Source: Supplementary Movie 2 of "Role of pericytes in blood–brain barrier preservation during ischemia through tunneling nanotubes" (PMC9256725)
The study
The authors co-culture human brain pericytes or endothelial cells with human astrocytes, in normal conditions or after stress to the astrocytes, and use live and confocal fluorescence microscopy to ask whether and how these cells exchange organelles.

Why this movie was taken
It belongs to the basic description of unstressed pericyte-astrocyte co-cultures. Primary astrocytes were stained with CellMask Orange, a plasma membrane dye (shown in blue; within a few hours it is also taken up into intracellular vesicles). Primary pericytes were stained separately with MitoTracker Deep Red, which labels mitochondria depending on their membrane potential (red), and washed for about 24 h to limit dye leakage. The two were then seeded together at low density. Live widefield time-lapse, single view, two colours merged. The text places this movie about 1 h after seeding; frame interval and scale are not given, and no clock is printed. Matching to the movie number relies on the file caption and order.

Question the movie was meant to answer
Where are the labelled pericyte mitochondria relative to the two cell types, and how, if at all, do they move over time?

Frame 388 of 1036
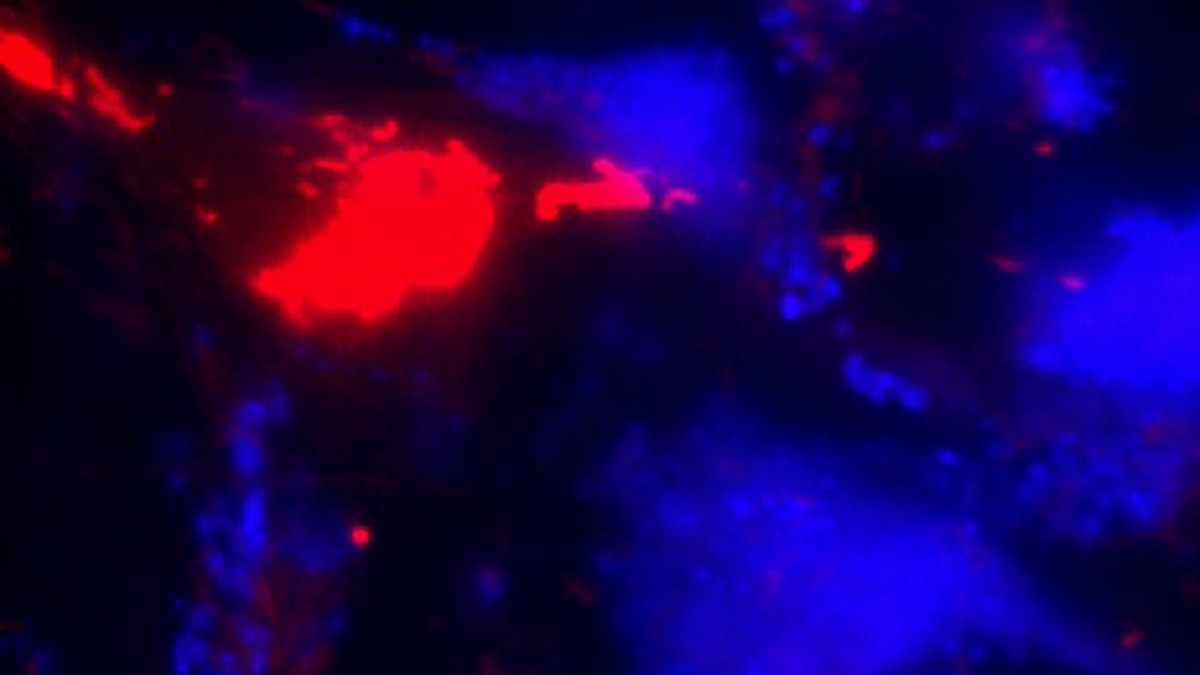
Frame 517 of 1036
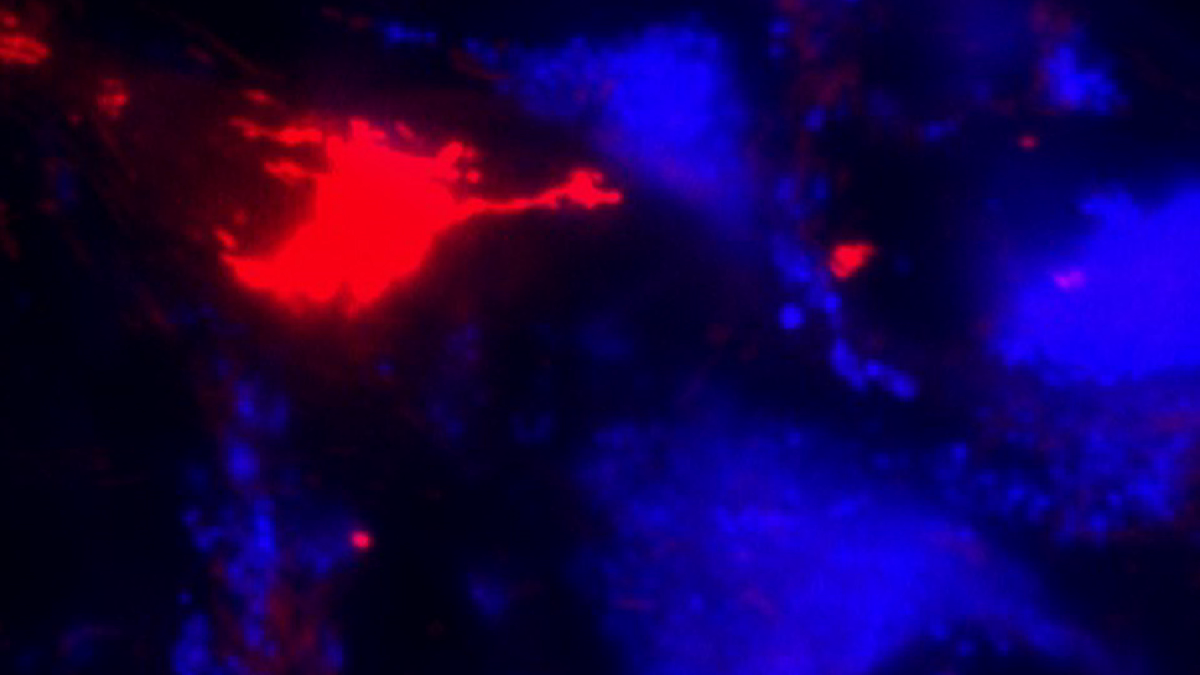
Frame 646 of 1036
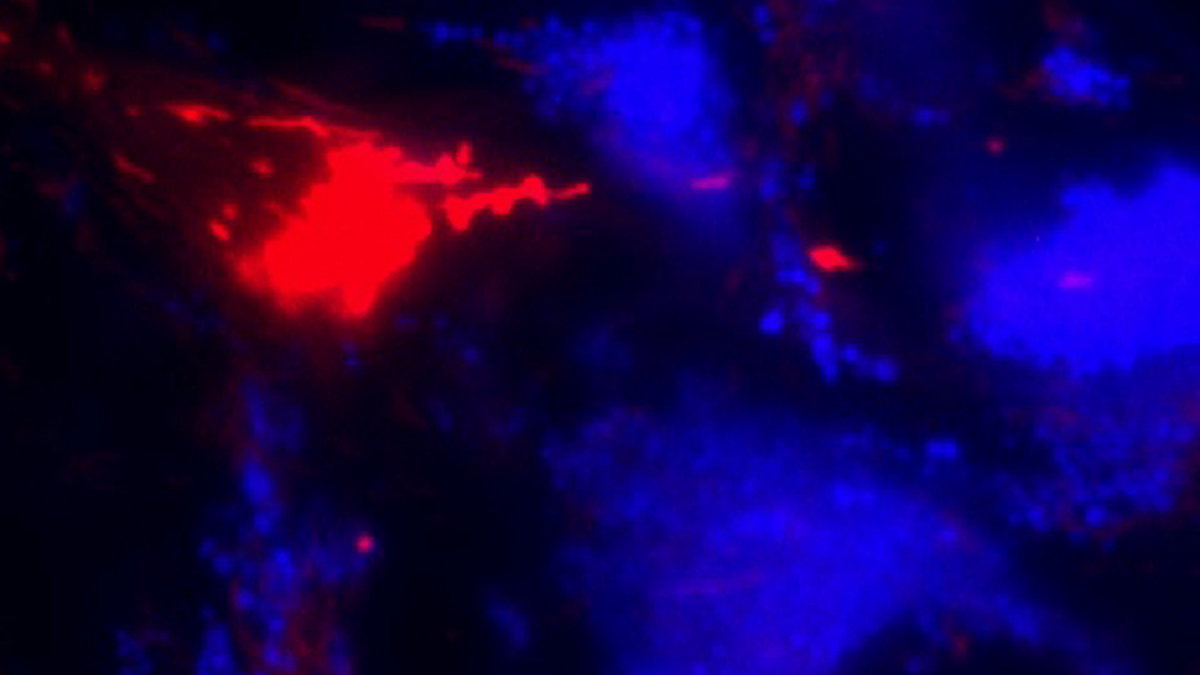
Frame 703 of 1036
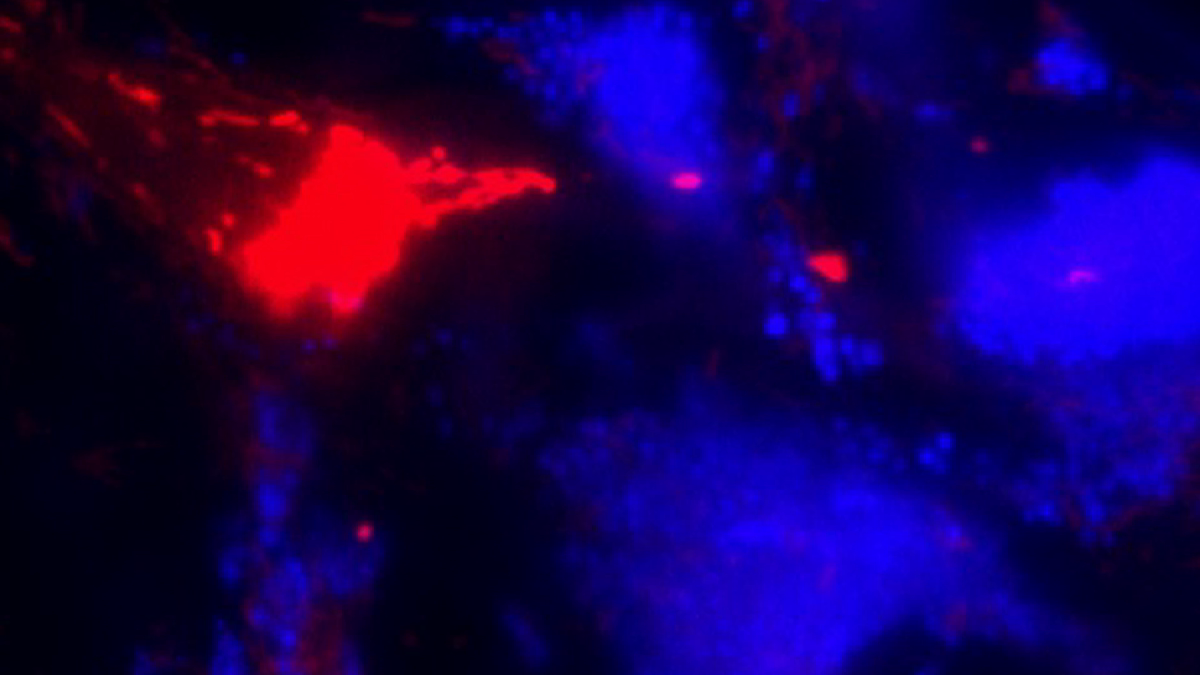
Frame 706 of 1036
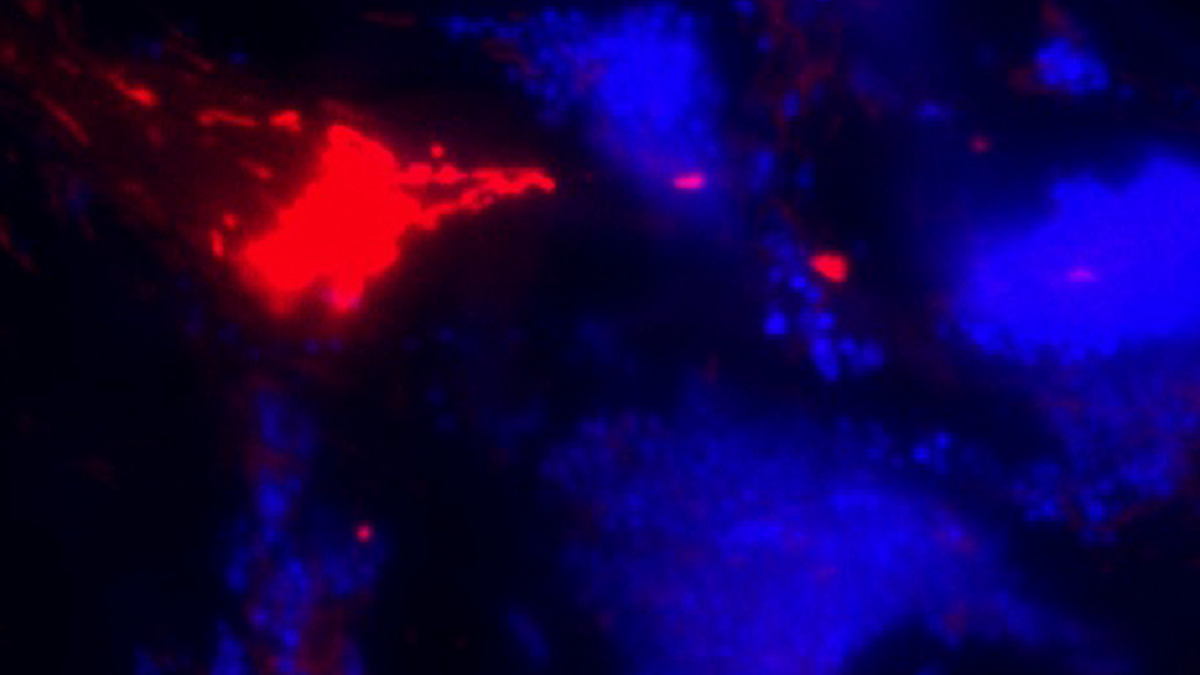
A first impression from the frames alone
The far astrocyte spreads over a nearly stationary pericyte-derived mitochondrion. Seen: the astrocyte's edge advances toward the pericyte past a mitochondrion that stays almost in place, so the overlap comes from the astrocyte's movement and not from delivery. The mitochondrion remains inside the outline to the end. Inference: covering, phagocytosis or simply growing over a thin pericyte process are all possible. This would be a passive route by which cells come to contain or appear to contain donor mitochondria, and a source of false positives in widefield transfer assays.

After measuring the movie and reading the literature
An astrocyte slides over a parked pericyte mitochondrion
In one movie used to show mitochondria travelling from a pericyte to an astrocyte, the final overlap of one mitochondrion with one astrocyte arises because the astrocyte moves across it, so that overlap cannot by itself show delivery.

What cannot be told comes first: whether this mitochondrion is ever inside the astrocyte. The movie has no depth and no pericyte membrane label. What can be told concerns one mitochondrion and one astrocyte.

A pericyte mitochondrion first lies just outside, then apparently deep inside, the astrocyte, and the astrocyte makes that change. Between frames 241 and 481 the mitochondrion moved a net 18 px away from the astrocyte, while the blue edge advanced 109 px toward the pericyte. Since blue brightness steps during the movie, I also tracked texture within the astrocyte. It moved about 120 px the same way over frames 321-1001, well above a flipped control, and a synthetic shift was recovered exactly. So the cell body translates, besides spreading or thickening. A debris spot stayed within about 10 px in x, which excludes lateral drift of this size.

The first reader's picture needs amendment. Before frame 480 these mitochondria are lively. A small one runs beyond the bright edge and returns; around frames 369-457 a piece leaves toward the pericyte and rejoins. Movement both ways on one line suggests a living process or nanotube already reaching the astrocyte's margin (inference). Afterwards the mitochondrion is parked. Over frames 481-801 it did not follow the astrocyte's texture, but over 321-361 and 841-1001 the two moved alike, and no thread to the pericyte is visible late on. These leave capture open.

My reading, at about 60%, is that the astrocyte moved over or under a pericyte process still holding the mitochondrion. Delivery into a thin dim lamella, or engulfment, is not excluded. False positive, engulfment and passive transfer all remain untested.

Of five other movies, one shows a related event: in movie 1 an astrocyte lobe shifts across pericyte mitochondria. Movie 8 speaks against a general rule, since there the donor's mitochondria advance. Movies 3, 10 and 12 showed none in sampled frames.

The paper uses this movie as Fig. 1A, panel A2. Its 20-min panel carries an arrow on this same mitochondrion, and the legend presents nanotube transfer. The panels match frames about 1, 241 and 481 by eye; between the last two the edge, not the mitochondrion, moved inward. Passages I retrieved do not mention this; the supplementary control concerns dye leakage. The paper's confocal sections of fixed cells are independent and not contradicted.

That widefield overlap does not prove containment is well known. This is one measured case of a familiar pitfall, of interest mainly because it touches a figure panel.

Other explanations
1. Nanotube delivery into the astrocyte, including delivery into a thin dim lamella before the thick body followed: about 20%. For: the track points at the astrocyte, one mitochondrion crossed the projected edge, and a dim blue haze precedes the bright edge. Against: that mitochondrion came back, and the final object moved outward, net, while the edge came to it.
2. Engulfment or severing of the process (phagocytosis, trogocytosis): about 15%. For: excursions stop after about 481; late motion (841-1001) is like the astrocyte's. Against: decoupled over 481-801, keeps its dye, changes shape. No blue vesicle is seen around it, but blue is saturated there (about 247), so that is weak.
3. Artefact (drift, brightness steps, threshold) as the cause of the whole overlap: <5%. Texture tracking and the debris marker speak against it.

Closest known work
Opened: PMC9256725 (source paper, passages and Fig. 1) is the nearest and the only paper I opened. Same mitochondrion, read as TNT transfer; left as new is the separation of the astrocyte's motion from the mitochondrion's.
Not opened (search abstracts only): PMC13030966, MitoTracker passes from astrocytes to neurons without mitochondria; PMC10917768, limits of mitochondrial dye as a transfer surrogate. Both concern false-positive transfer through dye, not cell overlap. PMC5485076, TNTs and phagocytosis of apoptotic cells; PMC13079925 and PMC6781437, trogocytosis by migrating or rearranging cells. These bear on rival 2 but not on this co-culture.
That widefield overlap cannot prove containment is established knowledge. Six literature searches found no matching live analysis; they cover titles and abstracts only, so absence is weak evidence.

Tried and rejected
Drift, brightness steps and threshold choice as full explanations. Faint red thread to the pericyte after frame 480: none visible, not decisive. Lysosomal capture: not seen, weak because blue is saturated. Movie 8 as a repeat: rejected, the red front advances (y about 190 to 135) to a roughly returning blue edge. CytoD movie 12 as a control: not discriminating, since an actin block could stop spreading too and no such contact is seen in the sampled frames. Full decoupling of mitochondrion and astrocyte throughout: rejected, since they move alike in 321-361 and 841-1001.

